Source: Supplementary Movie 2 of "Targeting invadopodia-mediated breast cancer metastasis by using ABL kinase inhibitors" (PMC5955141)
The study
The authors treat MDA-MB-231 human breast adenocarcinoma cells with one of three ABL kinase inhibitors (imatinib, nilotinib or GNF-5) or with DMSO as control, and test what this does to cell motility and invasion.

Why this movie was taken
It is one of four matching movies, one per treatment, of a 3D scratch wound assay. Cells were plated on Matrigel, the cell layer was scratched, and a top layer of Matrigel was added so that the cells are embedded. Inhibitor (10 µM) or DMSO was then added in medium with 10% serum. No label in the frames names the treatment; file order suggests imatinib, but this is not certain. Single panel, phase images from an IncuCyte Zoom (20x), no fluorescent marker. The cell-free band across the middle is the wound. One frame per hour for 12 h; the clock is at bottom right. Scale bar 300 µm; printed field 1.43 x 1.97 mm.

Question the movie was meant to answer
How do the cells at the wound edges behave in Matrigel over 12 h under this treatment, and does the width of the wound change?

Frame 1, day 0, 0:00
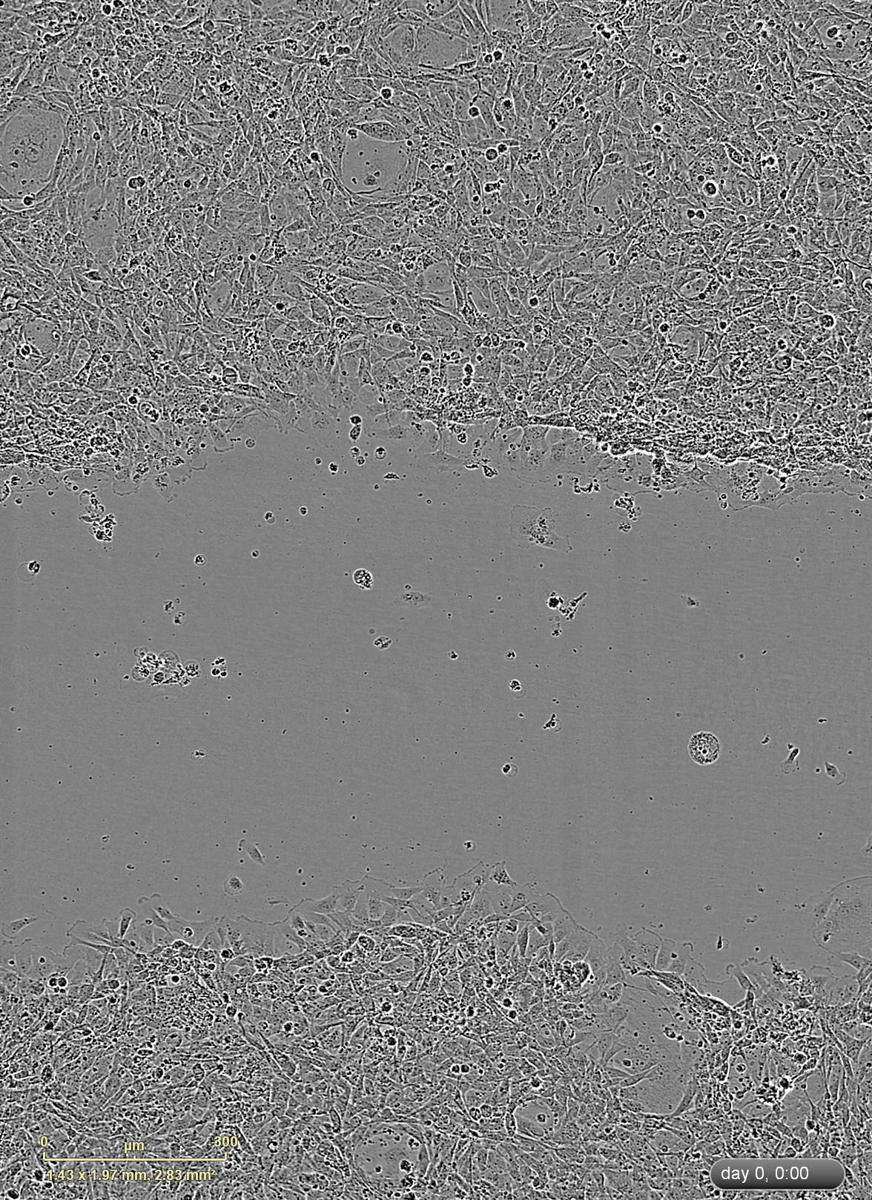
MDA-MB-231 cells are mesenchymal, triple-negative breast cancer cells that make little E-cadherin, so they usually invade as loosely attached individuals rather than as a tight sheet. To cross this gap, a cell must extend actin-driven protrusions, grip laminin and collagen IV in the Matrigel through integrins, and pull its body forward, squeezing through the overlying gel or digesting it with proteases. In other work, ABL1 and ABL2 kinases link integrin and growth-factor signals to actin regulators such as cortactin, and to invadopodia. The experiment asks whether inhibiting ABL changes this invasion, with serum supplying growth factors; the drug here is probably imatinib, which also hits kinases such as DDR1 and PDGFR.

At time zero the cells form two dense layers of spindle-shaped and polygonal cells, with scattered very large, flat cells that are probably polyploid. About 0.7 mm of nearly empty matrix separates them. The scratch has probably compacted cells and debris into the dense ridge along parts of the margins. Beyond it, edge cells already spread thin, broad lamellae into the gap, so they appear attached and polarising, most likely since wounding. A few isolated cells and clumps of rounded, probably damaged cells remain inside the wound. One frame cannot show whether the edges are advancing.

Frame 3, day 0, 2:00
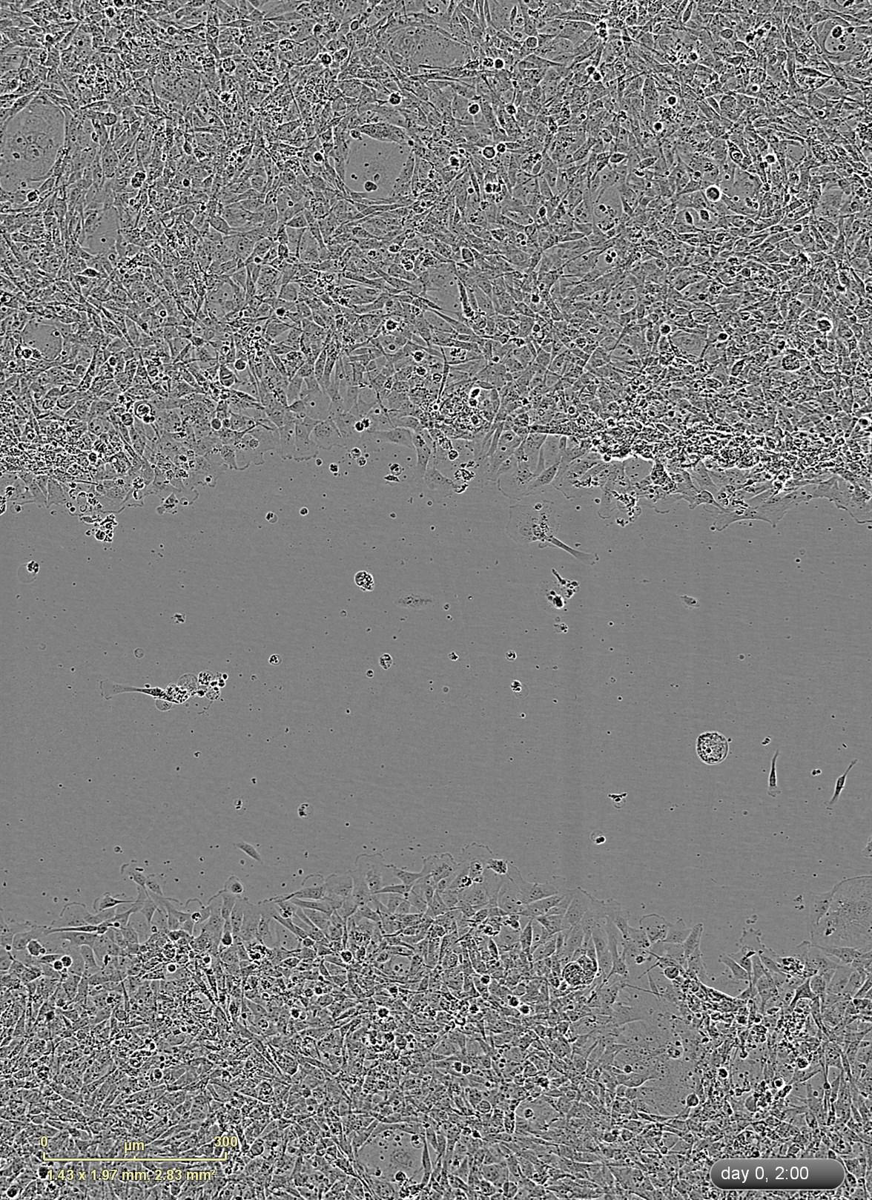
Cells on both margins now move from spreading into migration, and the wound begins to narrow. The fronts advance unevenly, by roughly 20 to 50 µm in two hours, with thin lamellae leading. Along the lower margin, cells lengthen and point into the gap, and along the upper one they spread out beyond the compacted ridge, which loosens in places but largely stays put. Two hours is too short for division to explain this, so actin protrusion and integrin traction probably drive it.

Isolated cells in the wound polarise too: two small ones stretch into spindles, and a tapered process extends from the large flat cell near the upper edge, or from a second cell beneath it. These cells therefore do not need neighbours to polarise. A cell also stretches out of the clump I called probably damaged, so that clump holds living, motile cells. If the inhibitor is acting, it has not abolished protrusion, but slowing cannot be judged without the DMSO control.

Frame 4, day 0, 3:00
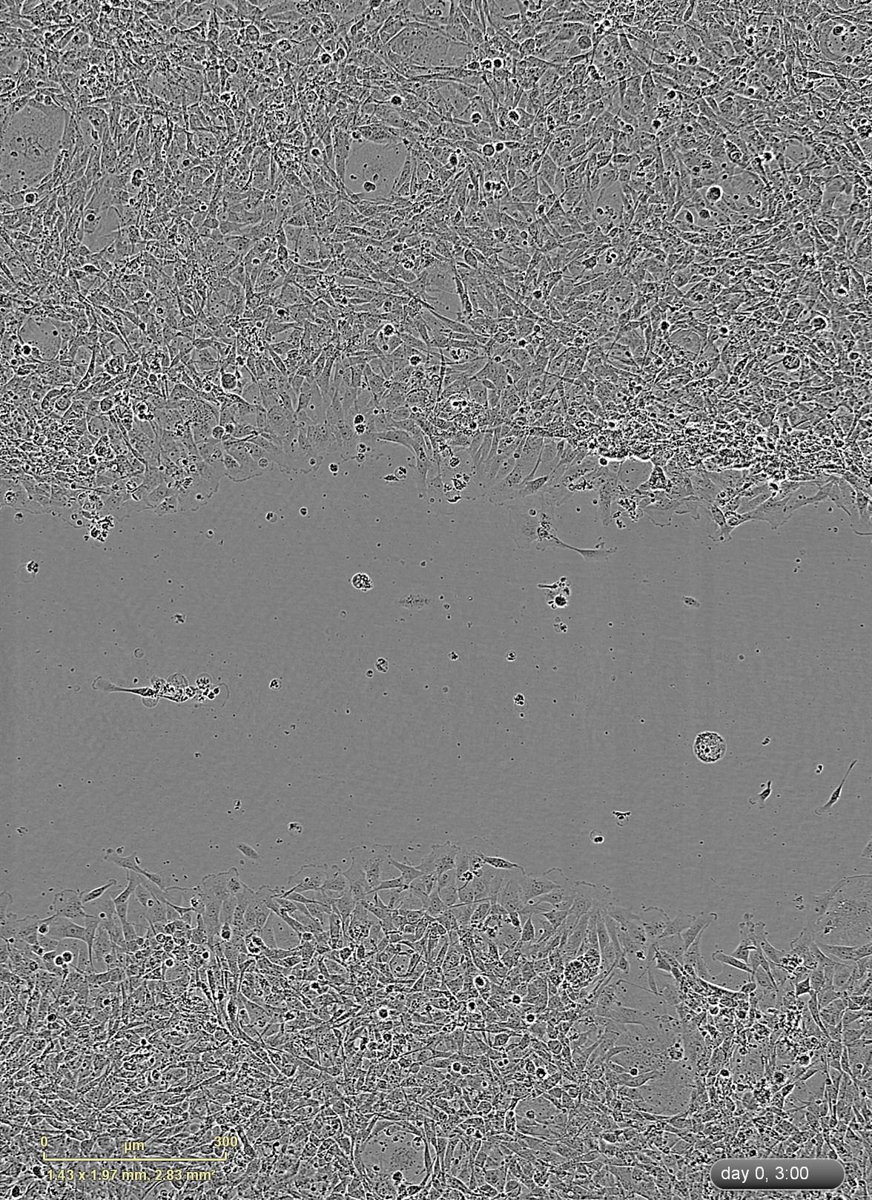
Both fronts keep creeping into the gap, still unevenly and by roughly 10 to 20 µm this hour, so the early advance is continuing rather than being a single burst of spreading. Along the upper margin, cells ahead of the ridge lengthen toward the gap and extend thin lamellae, while the ridge itself barely shifts. Along the lower margin, a few spindle cells reach ahead of their neighbours, as expected of weakly adhesive mesenchymal cells.

Near the upper edge, the tapered process lengthens and bends, with a thicker end beyond a narrow stalk. This favours a second cell crawling out from the large flat cell and trailing a tail, though no separation is visible.

One of the two small wound spindles shortens and moves slightly toward the lower margin, while the other stays stretched. That probably reflects lost grip or rear contraction, so polarity in lone cells is reversible. The mixed clump keeps its leading process but shows rounded, bleb-like outlines, possibly from stressed or dying cells alongside the motile one.

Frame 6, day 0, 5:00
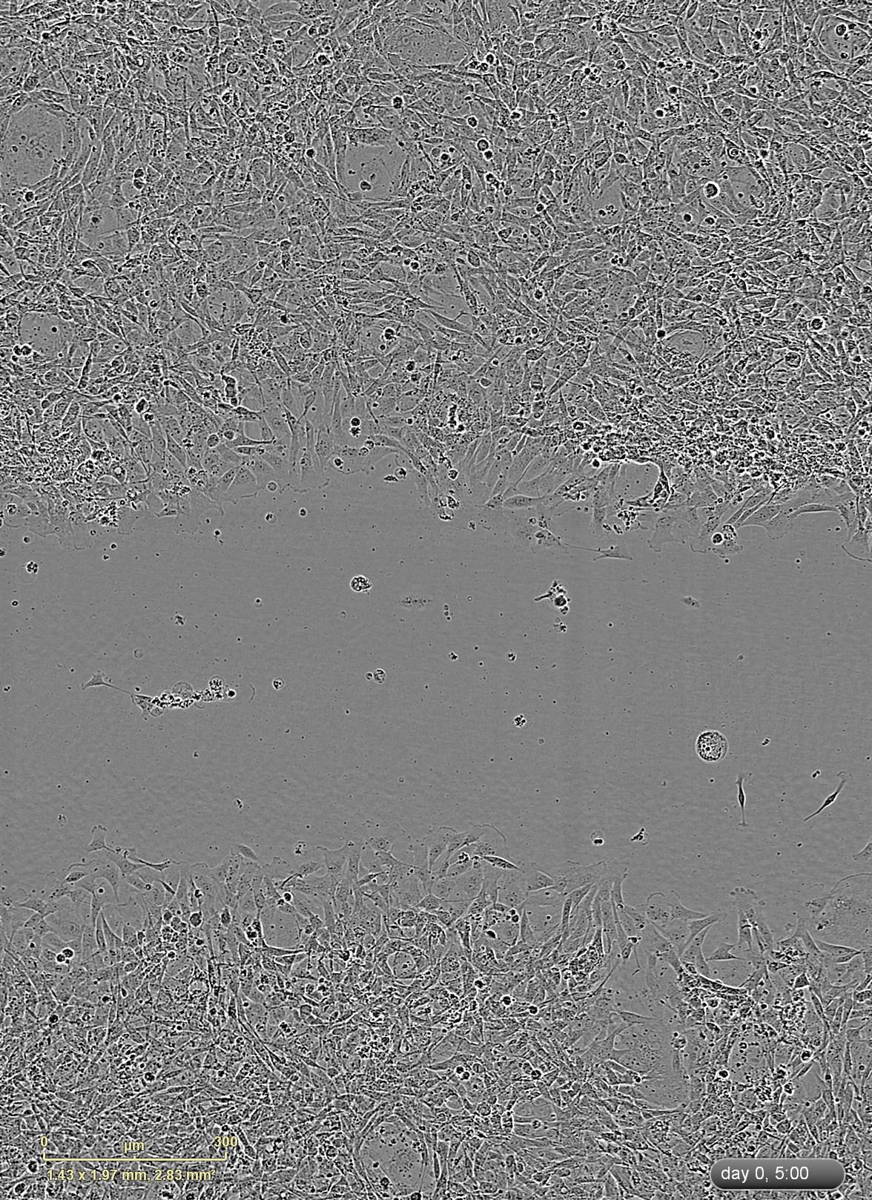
Both fronts keep migrating at roughly the earlier pace, about 10 to 20 µm per hour where they advance, so the wound narrows to about 0.6 mm but stays wide open. Leading cells extend thin lamellae beyond the upper ridge, while lower-edge cells point individual tips into the gap. The central upper margin sits farthest back only because the scratch left it recessed: its cells have come at least as far since 0:00 as those beside them, so the front keeps its starting shape as cells all along it crawl. Under the ridge a smooth-edged window, bordered by a taut strand, has widened, so some cells there still pull on one another.

Lone cells show the crawling cycle most clearly. A cell has drawn its body out of the mixed clump behind a fan-shaped front, leaving a thin tail, while a thin arc of lamella advances ahead of the clump's opposite end, so a second living cell probably pulls the other way. Near the large flat cell, the small body moves farther away as its stalk thins to a thread, strengthening the case for a second cell whose rear is slow to release. The spindle that had shortened stretches again by 4:00 and by 5:00 spreads its broader end away from the lower margin it had faced, so its front and rear have probably swapped. Protrusion and traction thus persist; any partial inhibition needs the DMSO comparison.

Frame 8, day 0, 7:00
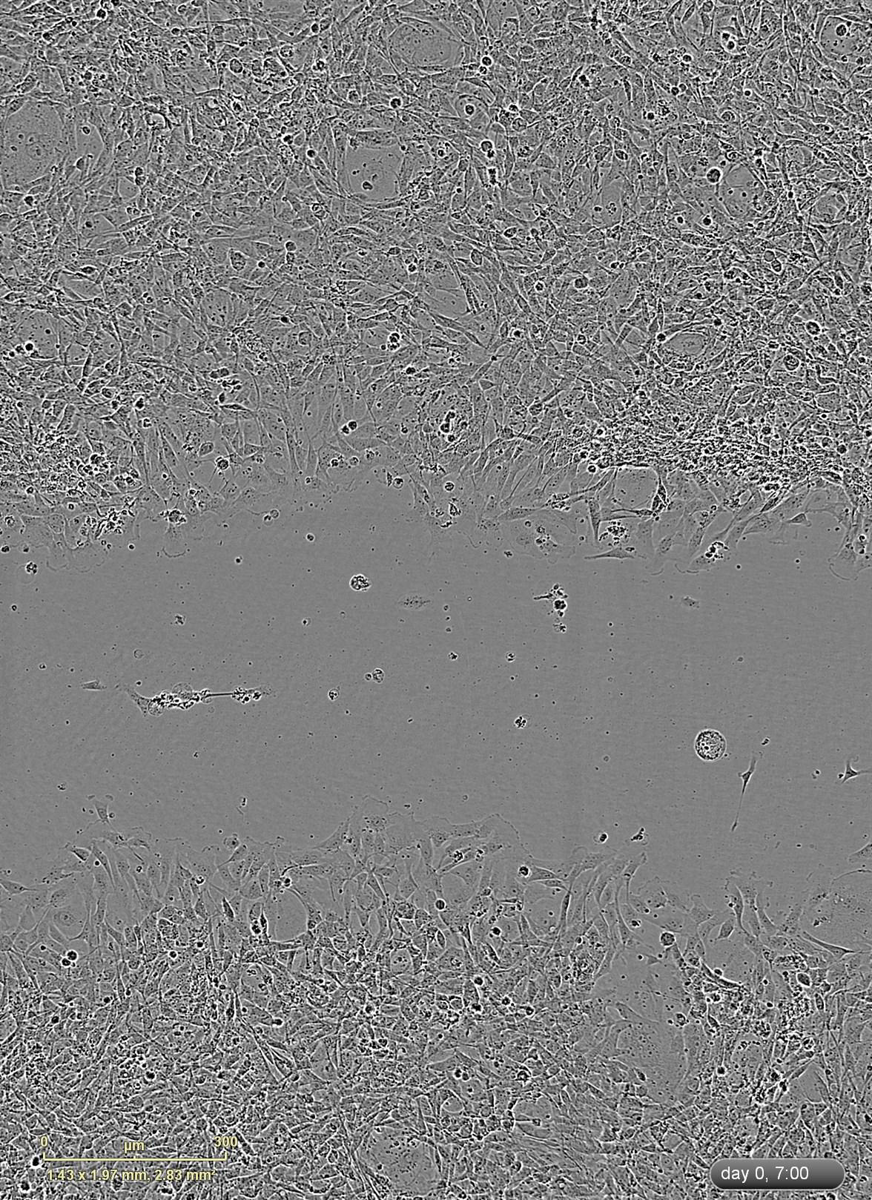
Both fronts keep advancing, by roughly 10 to 15 µm per hour where they move, leaving about 0.5 mm of open matrix. Beyond the upper ridge, which shifts far less than the cells ahead of it, elongated cells and thin lamellae fill more of the strip, and the recessed central margin advances at about the same rate as its flanks. Along the lower margin, small groups of spread cells push out as blunt lobes, probably as successive cells crawl into space opened by leaders.

The thread near the large flat cell is gone by 6:00, leaving a free spindle and confirming it as a separate cell. Its tail has released, probably through adhesion disassembly and actomyosin contraction. The leader that crawled out of the mixed clump does the same: by 6:00 its tail is gone and it sits apart as a compact cell, then spreads again by 7:00. A second cell now spreads from that end of the clump.

At the opposite end, the arc of lamella keeps advancing to 6:00, and by 7:00 a straight, taut strand joins the clump to a knot of rounded bodies behind a small foot. This supports a motile cell stretching itself and carrying rounded bodies along.

In the open wound, the spindle that had stayed stretched shortens into a compact, several-pointed cell and moves away from the lower margin, while its neighbour drags a long tail. Adhesion turnover therefore continues under treatment.

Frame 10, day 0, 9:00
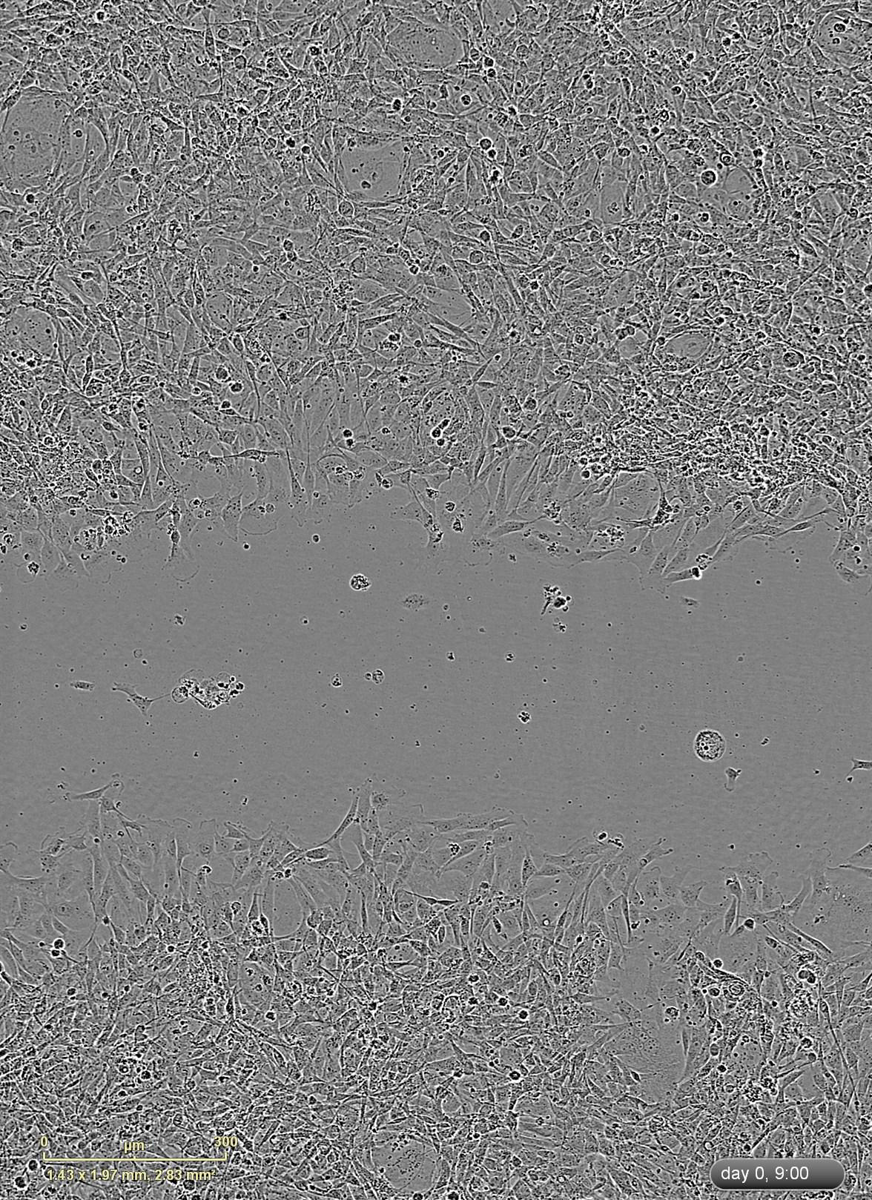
Both fronts keep invading, mostly by about 20 to 30 µm in two hours, and about 0.46 mm stays open on average, from roughly 0.35 to 0.58 mm along the wound. The central upper margin, whose cells stretch perpendicular to the wound, keeps pace with its flanks without catching up, so the recess left by the scratch persists. The upper front also draws level with the large flat cell and the spindle that had crawled away from it, so the wound narrows partly by taking in cells that were already inside it. Along the lower margin, spindle-shaped leaders reach out from the blunt lobes, though some lie along the edge, so polarity is not uniformly directed into the gap.

At the mixed clump, the spindle-shaped cell at one end draws apart from the rounded bodies but stays tied to them by a fine tether, still visible at 9:00. The opposite strand remains taut at 8:00 and has collapsed by 9:00, pulling its rounded bodies back into a compact cluster. This suggests that the strand was under tension and that the cell holding its far end lost its grip, so two cells had probably been stretching the clump in opposite directions. The long-tailed lone spindle also draws in its tail and becomes compact between 8:00 and 9:00, so rear release and contraction still work.

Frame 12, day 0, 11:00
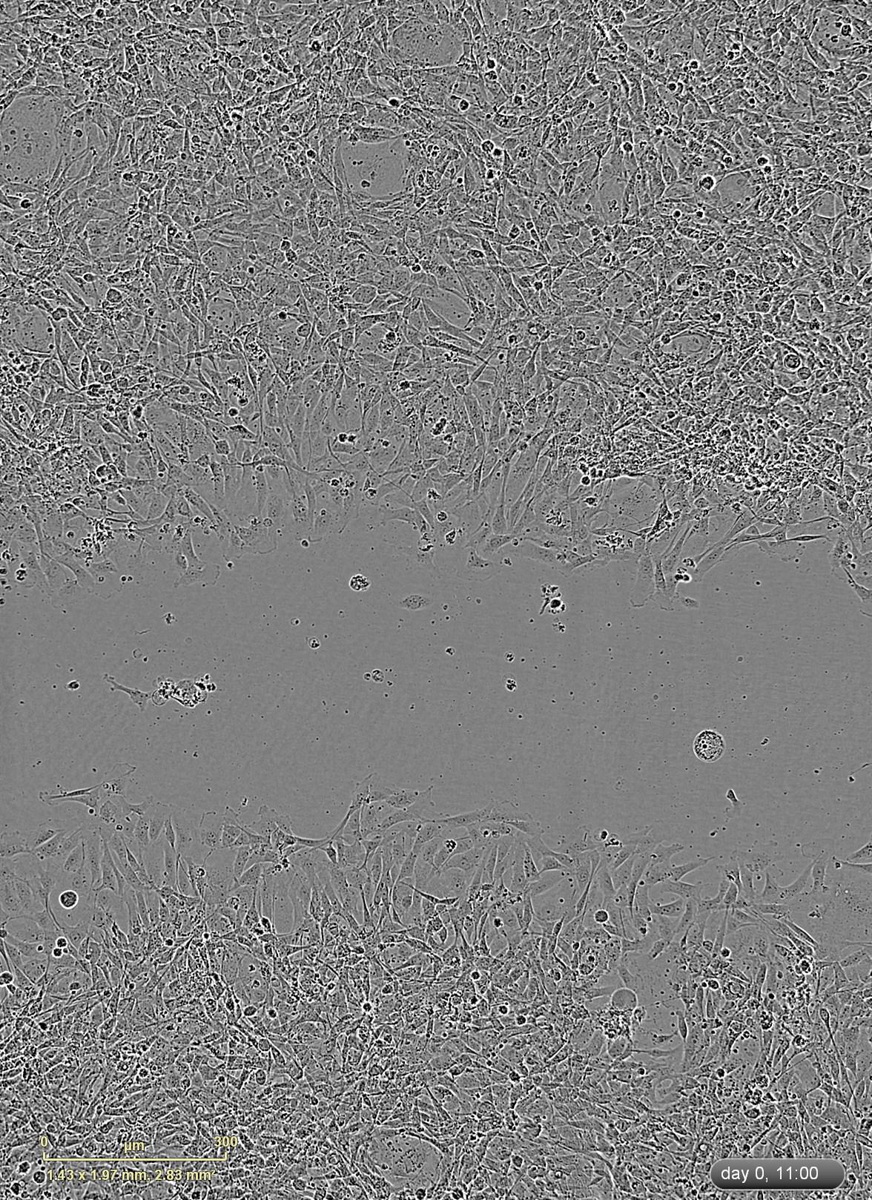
Both fronts keep invading, but unevenly: the upper one gains roughly 10 to 35 µm over these two hours where it moves, more along its left half, where broad lamellae lead, while much of the lower gains 20 µm or less. About 0.42 mm stays open on average. Slow lower stretches probably reflect leaders lying along the edge rather than lost motility. The lone spindle that had become compact now puts its lamella toward the lower margin and moves about 35 µm back that way, another reversal of direction.

Behind the lower front, a giant flat cell collapses. By 10:00 it has shrunk to a spiky body with retraction strands, baring matrix, and by 11:00 it is a rounded mass with a large bleb while neighbouring cells already spread thinly into the bared area. This looks like death of a probably polyploid cell, not clearly drug-induced. Nearer the lower margin, another large flat cell rounds up by 10:00 into a sphere about 25 µm wide and is still round at 11:00, probably in mitosis, though no division is visible and detachment before death is possible.

The mixed clump shifts about 40 µm toward the spindle cell beside it, whose body hardly moves. The tether between them shortens until they touch, so the anchored cell has probably reeled the cluster in by contracting its rear.

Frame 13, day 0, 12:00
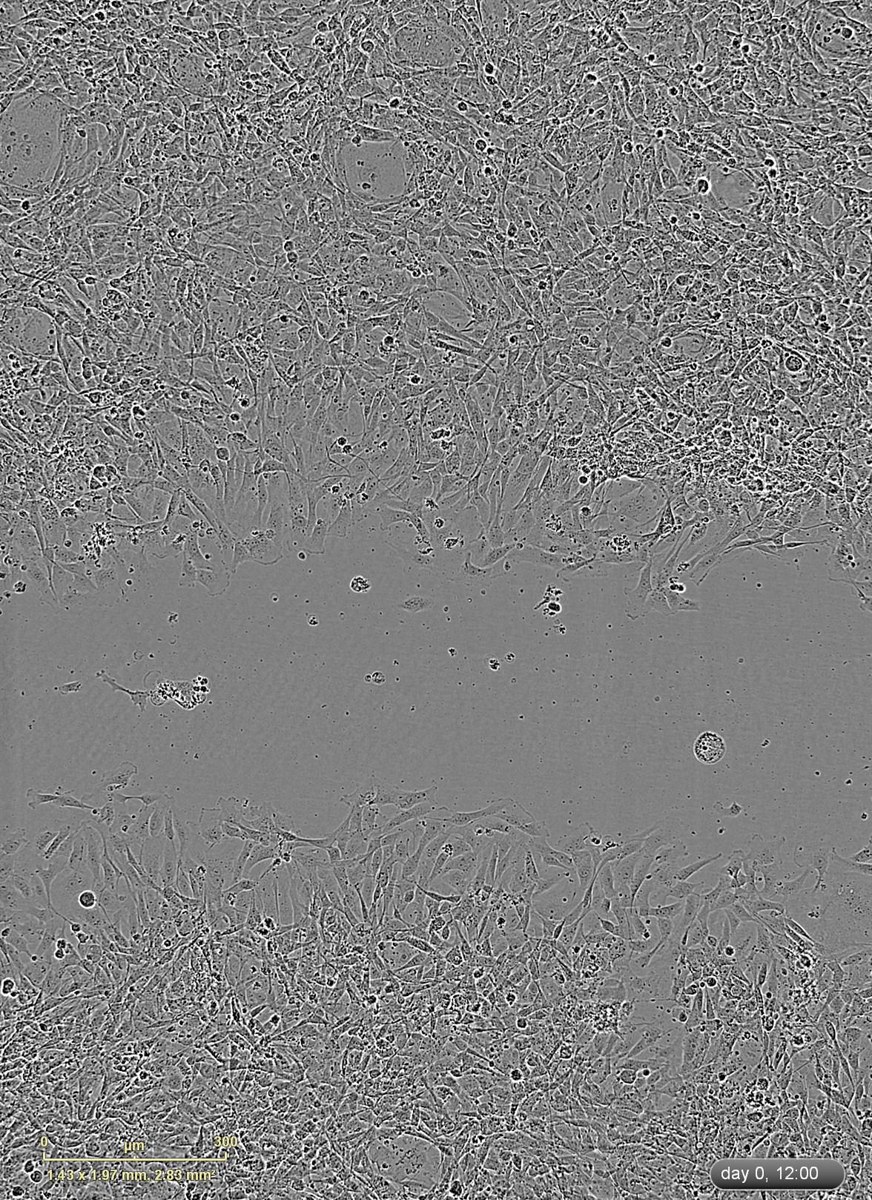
Both fronts still creep forward in this last hour, the upper by roughly 10 to 20 µm where it moves, which is close to its earlier hourly pace; one hour is too short to show a slowdown. About 0.4 mm stays open on average, from roughly 0.28 to 0.48 mm, so the wound has narrowed by about 45% in 12 h, averaging about 13 µm per hour per edge. Invasion therefore persists under treatment, but only comparison with DMSO can show whether it is slowed. The compacted upper ridge stays put, while cells ahead of it lie along the margin or point into the gap.

Lone cells still remodel their adhesions: the leader freed earlier from the mixed clump, which had rounded up, spreads again into an elongated shape, and the lone cell heading for the lower margin moves about 20 µm closer, flattens and turns parallel to it. The clump and its spindle stay joined and barely move, so that pull has stalled.

The collapsed giant cell is now a granular mass and its large bleb has faded to a faint disc, as expected if the membrane leaks, which supports death. The rounded cell near the lower margin is still round, at least two hours after rounding, without visible daughters. That weakens my mitosis reading, though a large, probably polyploid cell could be delayed in mitosis.

